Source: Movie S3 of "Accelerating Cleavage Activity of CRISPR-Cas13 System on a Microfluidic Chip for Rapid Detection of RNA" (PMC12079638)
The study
The authors combine Cas13a with ion concentration polarization (ICP) in a single straight channel, 20 µm high, with a cation-selective hydrogel membrane at its centre. Voltage across the channel is meant to concentrate charged molecules on the anodic side of the membrane. They ask whether target RNA can be detected without enzymatic amplification.

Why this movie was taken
It is the test with synthetic SARS-CoV-2 RNA at 0.1 copy/µL, a very low concentration in the dilution series. No cells are present: the mix contains LbuCas13a, crRNA, target RNA and a poly-U reporter. Green is FAM fluorescence from reporter cut by Cas13a. Single epifluorescence view, probably of the channel beside the membrane, at 60 V after preheating to 37 °C. The view may be shifted during filming for tracking. Stated rate is 10 FPS; whether this is playback or acquisition is unclear. No clock or scale bar is visible in the two frames seen.

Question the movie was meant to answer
Does reporter fluorescence change over time during ICP at this RNA concentration, and if so, when and where?

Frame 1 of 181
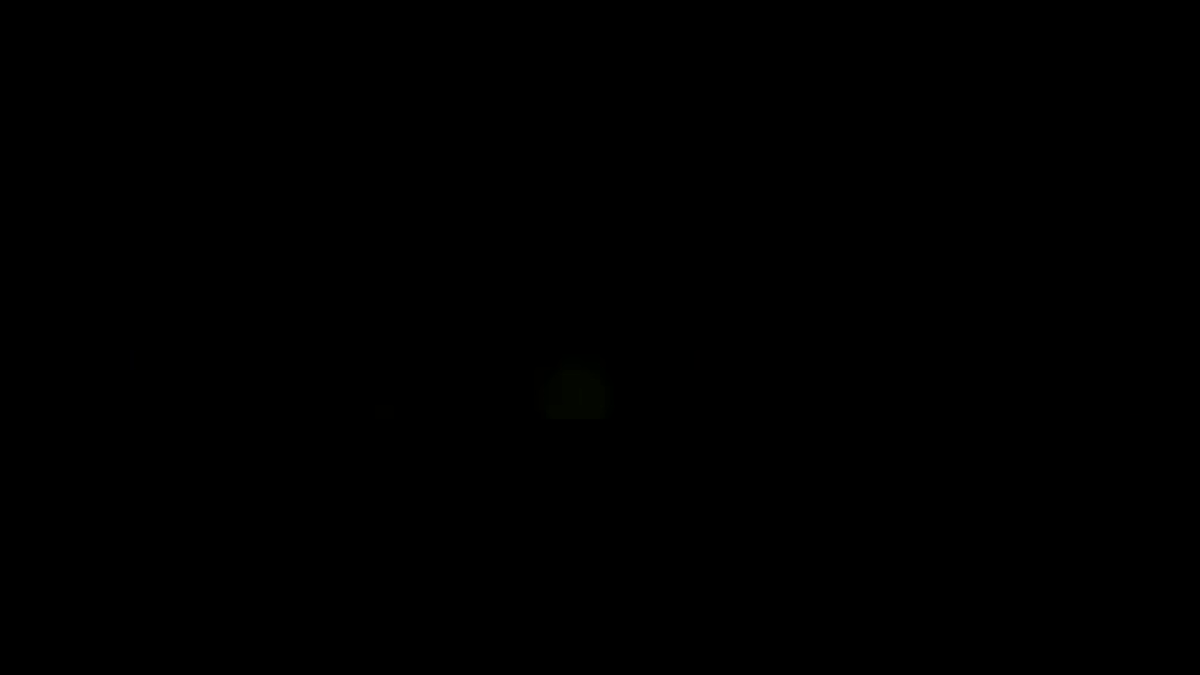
This is a cell-free detection reaction in which LbuCas13a, guided by its crRNA, searches for SARS-CoV-2 RNA. In other work, target pairing activates the enzyme's HEPN nuclease site, which then cuts nearby U-rich RNA many times over. Each cut in the poly-U reporter frees FAM from its quencher, so one target can yield many fluorescent fragments.

At 0.1 copy/µL, a nanolitre-scale volume would usually hold no target at all. ICP is meant to overcome this: as the membrane passes cations, an ion-depleted zone forms on its anodic side, and anionic RNA, reporter and probably the Cas13a complex stack at its boundary, where electrophoresis opposes flow. Crowding them should speed target binding and cleavage. FAM-bearing fragments should stack too, so brightness will combine cleavage with accumulation, and concentrated uncut reporter could add background through imperfect quenching.

At the start, the mix holds no detectable free FAM and no stacked plug. The only signal, seen after strong brightening, is one faint round spot. A stacked plug should form a band across the channel, so the spot is more likely a trapped object or a feature of the device. The dark channel is the baseline for any later rise, and it does not show whether the voltage is already acting.

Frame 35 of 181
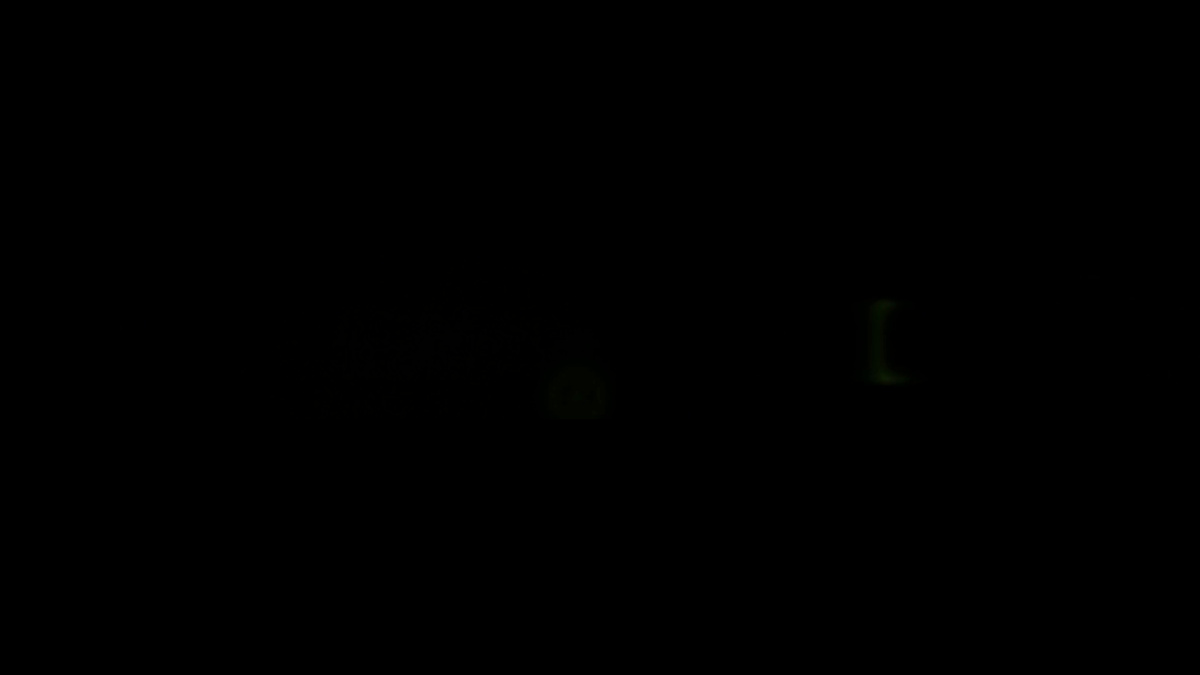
ICP is now concentrating FAM-bearing molecules into a plug at what is probably the edge of the ion-depleted zone. The plug first becomes detectable around frame 20 as two faint spots at the side walls, joins into a narrow band across the channel, and then advances a little over one channel width with a brief pause near frame 31. It brightens steadily as it goes, while the solution behind it stays dark. The round spot stays put, so the plug itself is moving. Most likely the membrane lies behind it, and the spreading depletion zone drives the stacked anions toward the anode.

The plug is brightest beside the side walls, where it trails back into the dark zone. Electroosmotic flow along charged walls, with return flow mid-channel, could draw it out this way.

The brightening could come from stacking intact, leaky reporter as well as from Cas13a cleavage, so it does not yet show target detection. The spot now shows ring-like structure, which fits an out-of-focus trapped object or channel feature.

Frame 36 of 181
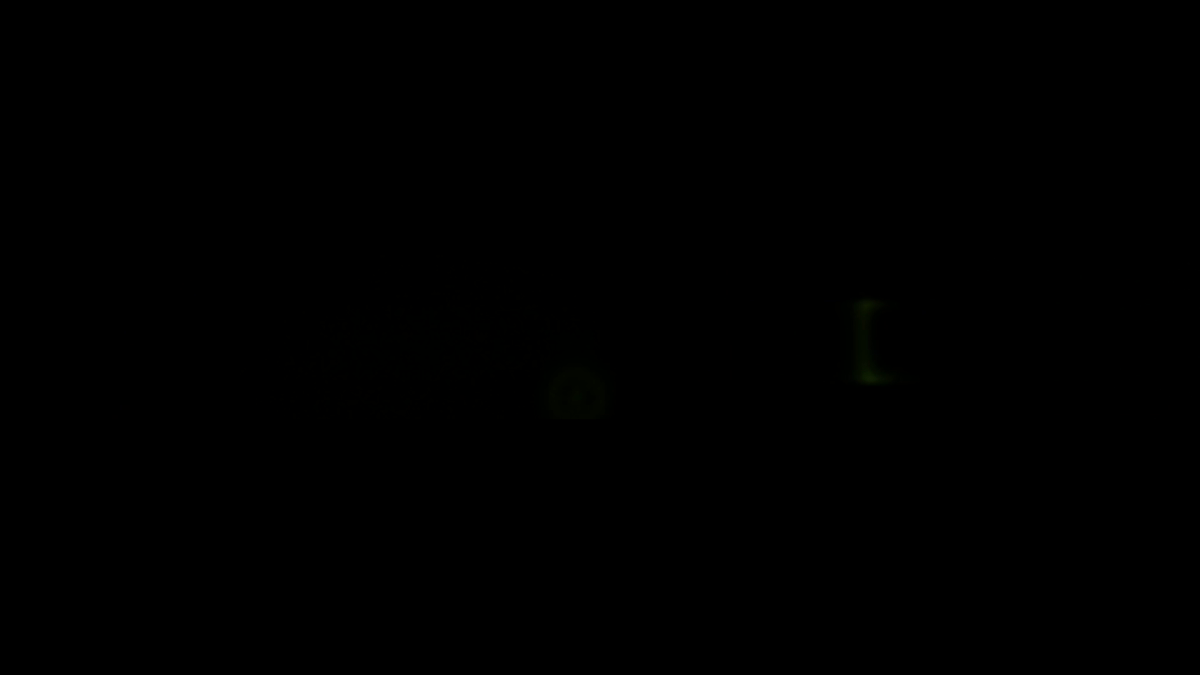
The depletion front continues to sweep the stacked anions along the channel, probably toward the anode. In this single frame the plug moves just under a fifth of the channel width while the fixed patch stays in place, so the FAM-bearing molecules themselves are moving. The mid-channel band and the wall-side lobes advance nearly together, and the band barely widens. Diffusion alone would spread it both ways, so a moving balance between electrophoresis and flow is probably carrying and refocusing it. The solution behind remains dark, as expected if anions are being excluded from the depletion zone.

The plug gains a little FAM signal over this step, about 8%, most visibly at the walls. That continues the gradual climb of the preceding frames and is no burst of Cas13a cleavage. The front gathers more reporter as it goes, and the plug is moving toward mid-field where light may be stronger, so a small step like this cannot separate stacking from cutting. Transport is the clearest process here, and target detection remains open.

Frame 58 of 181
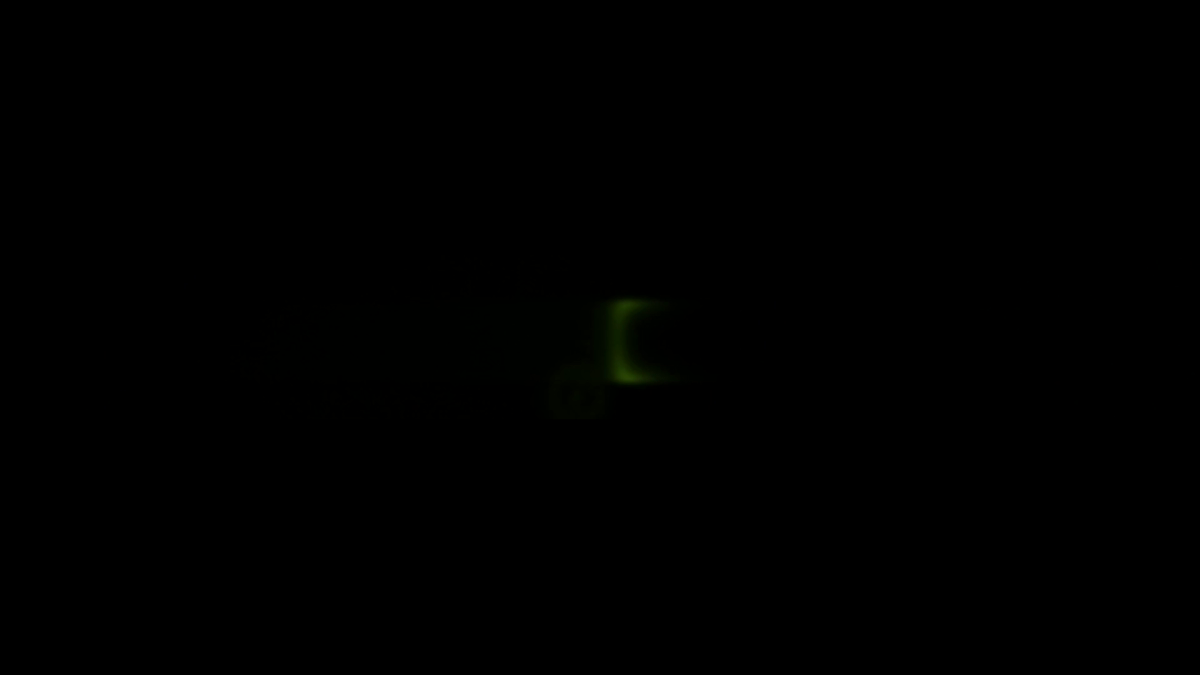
ICP keeps loading FAM-bearing molecules into the plug as the depletion front carries it about three channel widths onward, almost to the fixed patch. The band brightens clearly and gradually, most at the walls, so stacking, cleavage or both now outpace dispersion. The advance is uneven: it slows to less than half its initial speed midway, then recovers. The patch stays put, so this is not a tracking shift. The balance between flow and electromigration probably fluctuated, although uneven frame timing could look similar.

The plug also bows more strongly, its wall-side tails reaching farther back into the dark depleted zone. This fits wall electroosmosis with mid-channel return flow, which would also mix Cas13a, target and reporter.

The plug still brightens while it moves slowly, but incoming flow could keep feeding it reporter, so this does not prove cleavage. A no-target control under the same voltage would be needed to separate activated Cas13a from concentrated background.

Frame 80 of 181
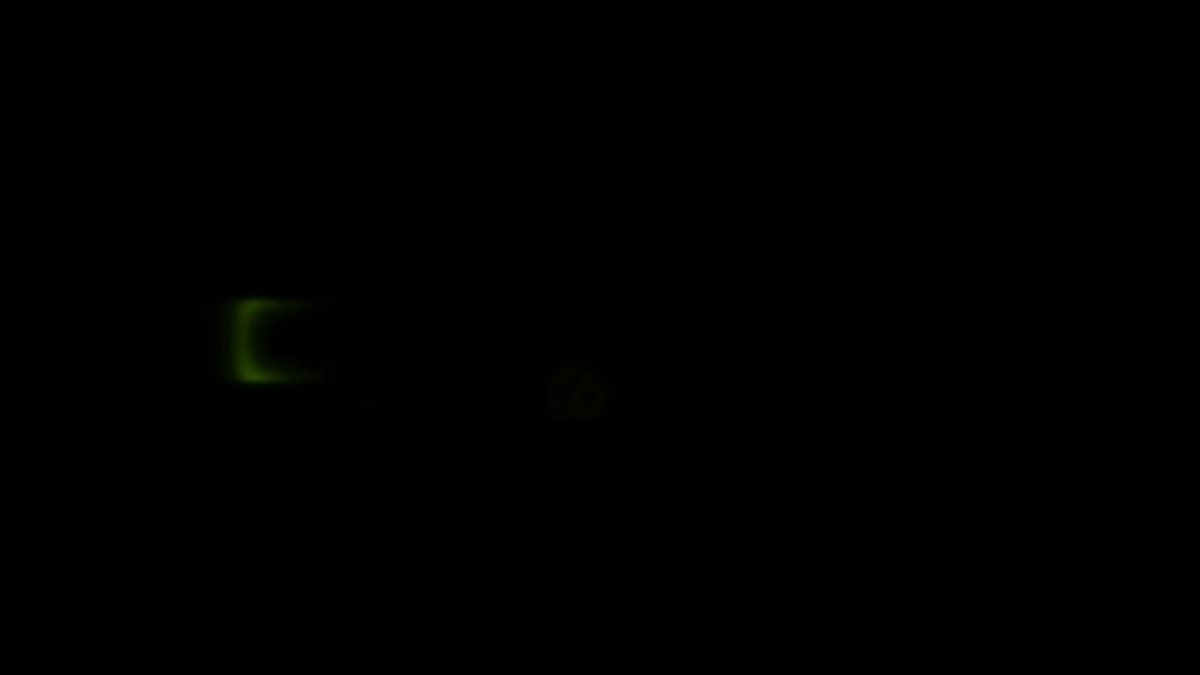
The depletion front now drives the stacked anions along the channel at a nearly steady pace, covering about four and a half channel widths. This is faster than its average over the previous interval, so the earlier slowdown was transient. The plug passes the fixed patch without stopping, and the patch remains behind, little changed, so it neither blocks transport nor visibly retains FAM.

The plug keeps its bowed shape with long wall-side tails, so wall electroosmosis, return flow and electromigration have probably settled into a moving balance. Its FAM signal climbs by about a quarter until shortly after it passes the patch, then levels and slips back as the plug nears the far side of the field. The late fall may be weaker light there, or newly stacked reporter may be offset by dispersion into the tails.

Cas13a and reporter probably travel together, so strong collateral cleavage should brighten the plug wherever it goes. No sustained rise of that kind is resolved here. Slow cleavage could be hidden by position or dispersion, or the plug may not yet contain target RNA, so detection remains unproven.

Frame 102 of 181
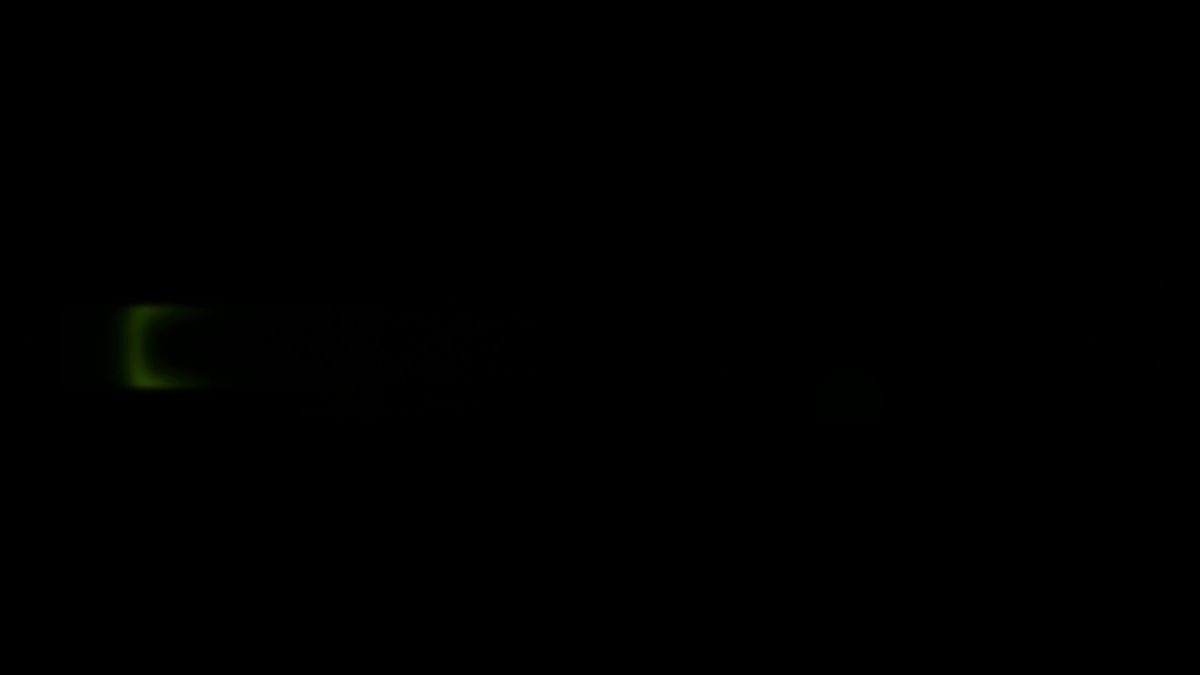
The depletion front keeps carrying the stacked anions along the channel at an almost unchanged pace, adding about four and a half channel widths, as in the last interval. From about frame 90 the plug seems to stop and turn back, but the fixed patch shifts the same way and three to four times as fast, so the view is being moved to follow it. Measured against the patch, the plug never reverses. Electrophoresis, flow and depletion-zone growth therefore probably remain in balance, and the bowed band and wall tails persist.

The plug dims toward the field edge and recovers as it is brought back inward, while the patch fades toward the opposite edge. Uneven illumination or light collection best explains both, rather than loss and renewed cutting of reporter. Some of the brightening since the plug appeared may therefore be positional.

Compared at the same field position before and after the turn, the plug is now about a third brighter, most clearly in its mid-channel core. That is a real gain in signal, which fits continued stacking or Cas13a cleavage but identifies neither.

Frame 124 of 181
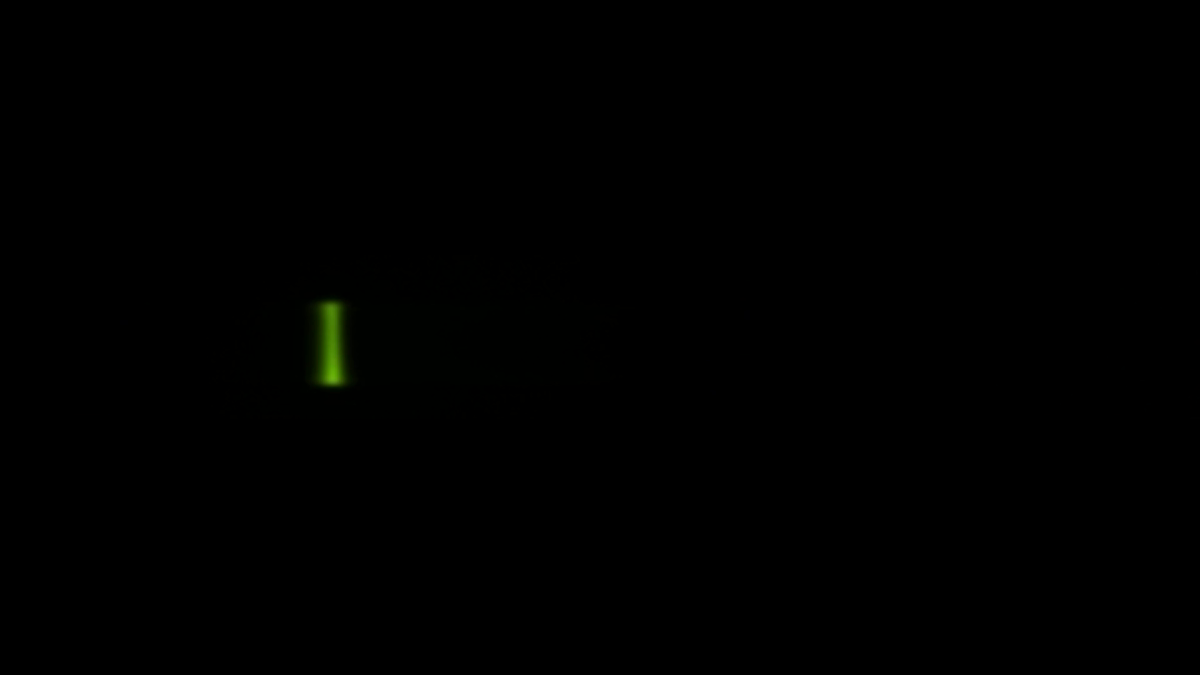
The plug is refocusing: its long wall-side tails retract into the band, which ends nearly straight and pinched in mid-channel. The tail at the dimmer wall shortens first. Elsewhere, ICP bands of slow-migrating protein protrude along the walls into the depletion zone, while more mobile DNA forms plug-like bands (PMC5739909). Here the wall-driven flow has probably weakened relative to electromigration.

The view is still being moved after the plug, so its apparent retreat is an advance. Until the fixed patch leaves view near frame 117, the plug gains ground against it but slows, from about a fifth to a sixth of a channel width per frame, as the tails retract. A lengthening depletion zone that weakens the driving field could do this.

The mid-channel core brightens, pauses around frames 108–112 while the tails draw in, then more than doubles by frame 124. It ends about three times brighter than when the plug last crossed this field position, so uneven light cannot explain the gain. Gathering the tails concentrates FAM, but most of the rise follows their retraction. Stacking and Cas13a cleavage both remain possible.

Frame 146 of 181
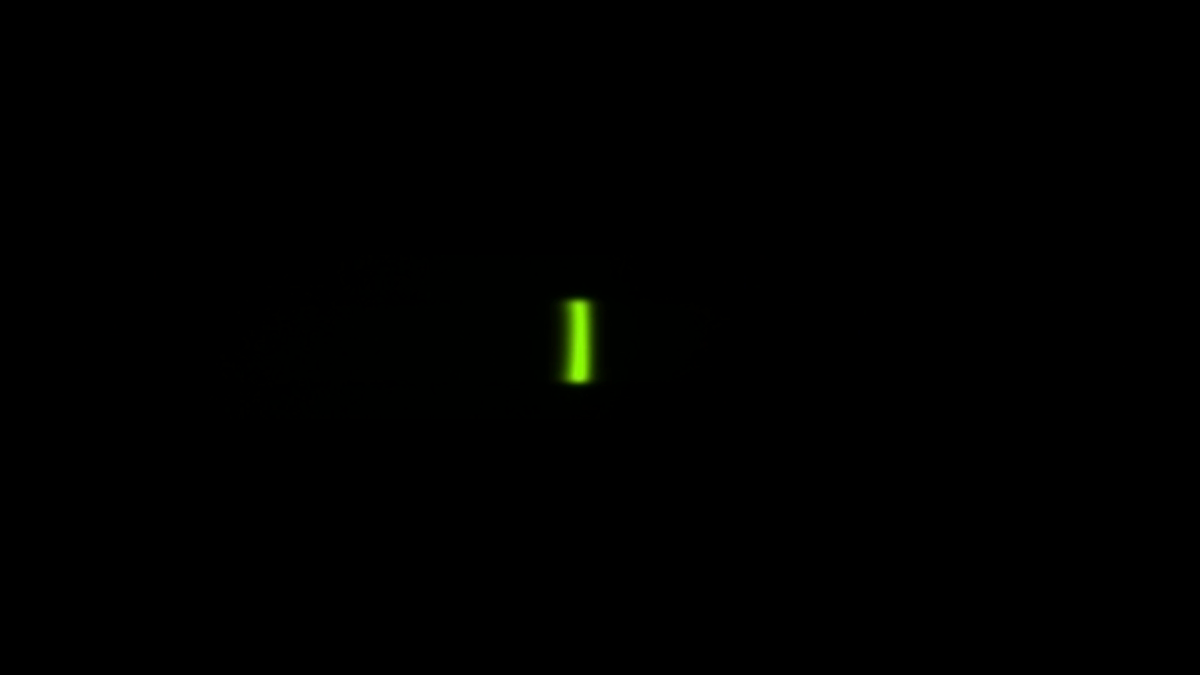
The plug gains FAM strongly while staying compact: its total signal rises by about three quarters. The rise is gradual and begins from the brighter wall, then the mid-channel core and dimmer wall catch up until the band is almost evenly bright. The long tails had already retracted and the band hardly changes width, so tail-gathering cannot explain much of this gain. Ongoing stacking or Cas13a collateral cleavage probably adds FAM. Position in the field may exaggerate the rise. From about frame 140 the core is close to saturation, which hides any later increase there.

The plug crosses about three channel widths of the view at nearly the pace it showed while the patch was still sliding past. Camera tracking has therefore probably continued, with the plug still advancing in its original direction, a little slower than before. Its bow has also turned over: the wall edges, which used to trail into the depleted zone, now slightly lead the core. Wall electroosmosis relative to the plug has probably changed as the stack grew.

This is the strongest FAM rise so far, but concentrated intact reporter could contribute, so it does not prove target detection.

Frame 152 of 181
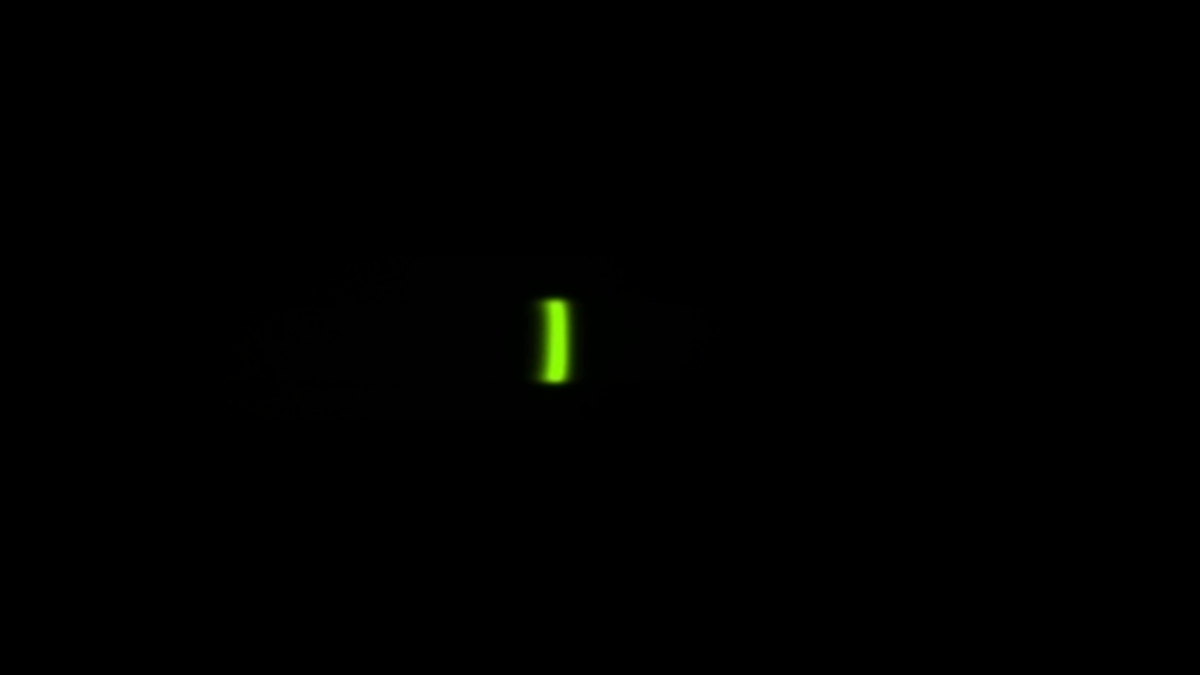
The plug keeps gaining FAM and keeps advancing; its apparent turnaround is almost certainly the end of camera tracking. It moves a quarter of a channel width one way in the view, then switches within a single frame, near frame 148, to a steady drift the other way of about half a width. The jump in apparent speed matches the rate at which the view had been moving while the patch was visible, and the plug does not change shape across it. Electromigration and flow therefore did not reverse: the drift now seen in a still view is the plug's true advance along its original direction, at about an eighth of a channel width per frame, slower than early on.

The bow, now clear on both faces, has the wall edges leading the core, opposite to the early trailing tails.

The total signal rises by about a tenth and the saturated core widens. Compared at the same field position eight frames earlier, the gain is also about a tenth, so uneven light cannot explain it. More FAM is accumulating, through Cas13a cleavage, stacking of FAM-bearing molecules, or both.

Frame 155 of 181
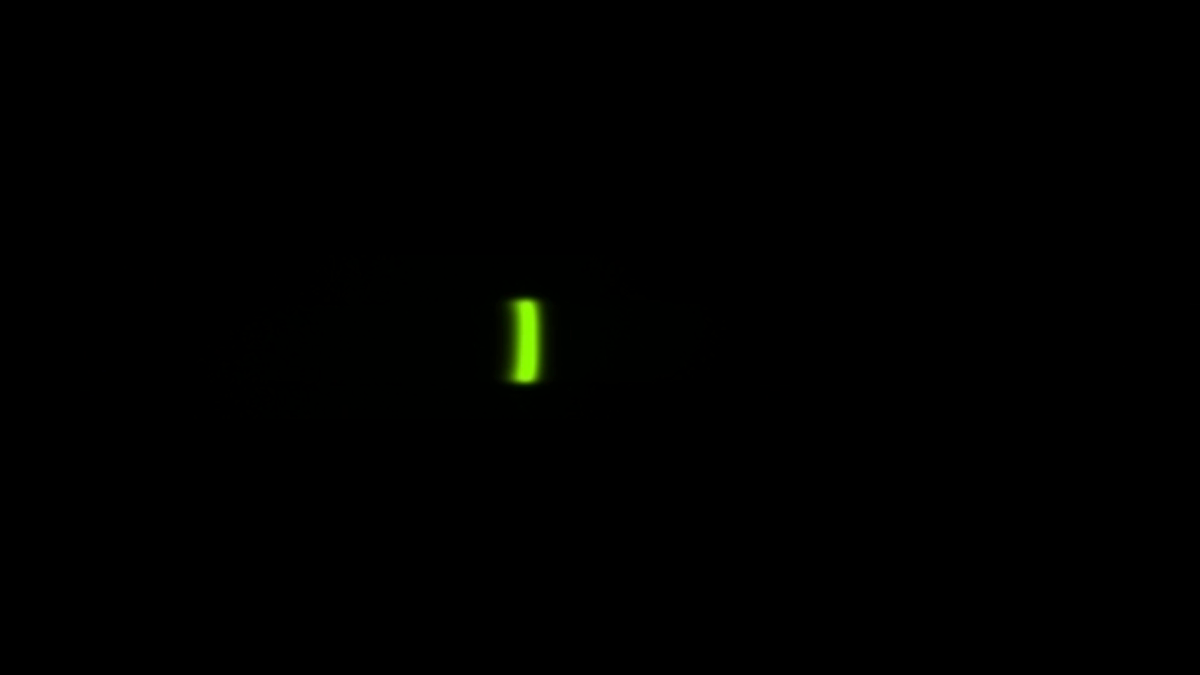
The depletion front carries the compact plug onward while it continues to gain FAM. The plug advances just over a third of a channel width in nearly equal steps, and the whole band moves as one. This is probably its true motion, in the original direction and away from the membrane, now that the view has stopped following it. Steady travel without distortion means electromigration and flow are still balanced at the front. The wall edges keep leading the core slightly.

The total signal rises by about 5% and the saturated core broadens clearly, while the outer flanks widen only a little. Loss by diffusion would broaden the flanks instead, so FAM is still being added to the stack or the plug is entering stronger light. Both probably contribute: at this field position the plug is nearly a fifth brighter than on its previous pass, fourteen frames earlier. Whether Cas13a cleavage or stacking supplies the FAM stays open, and saturation makes the true gain larger than it looks.

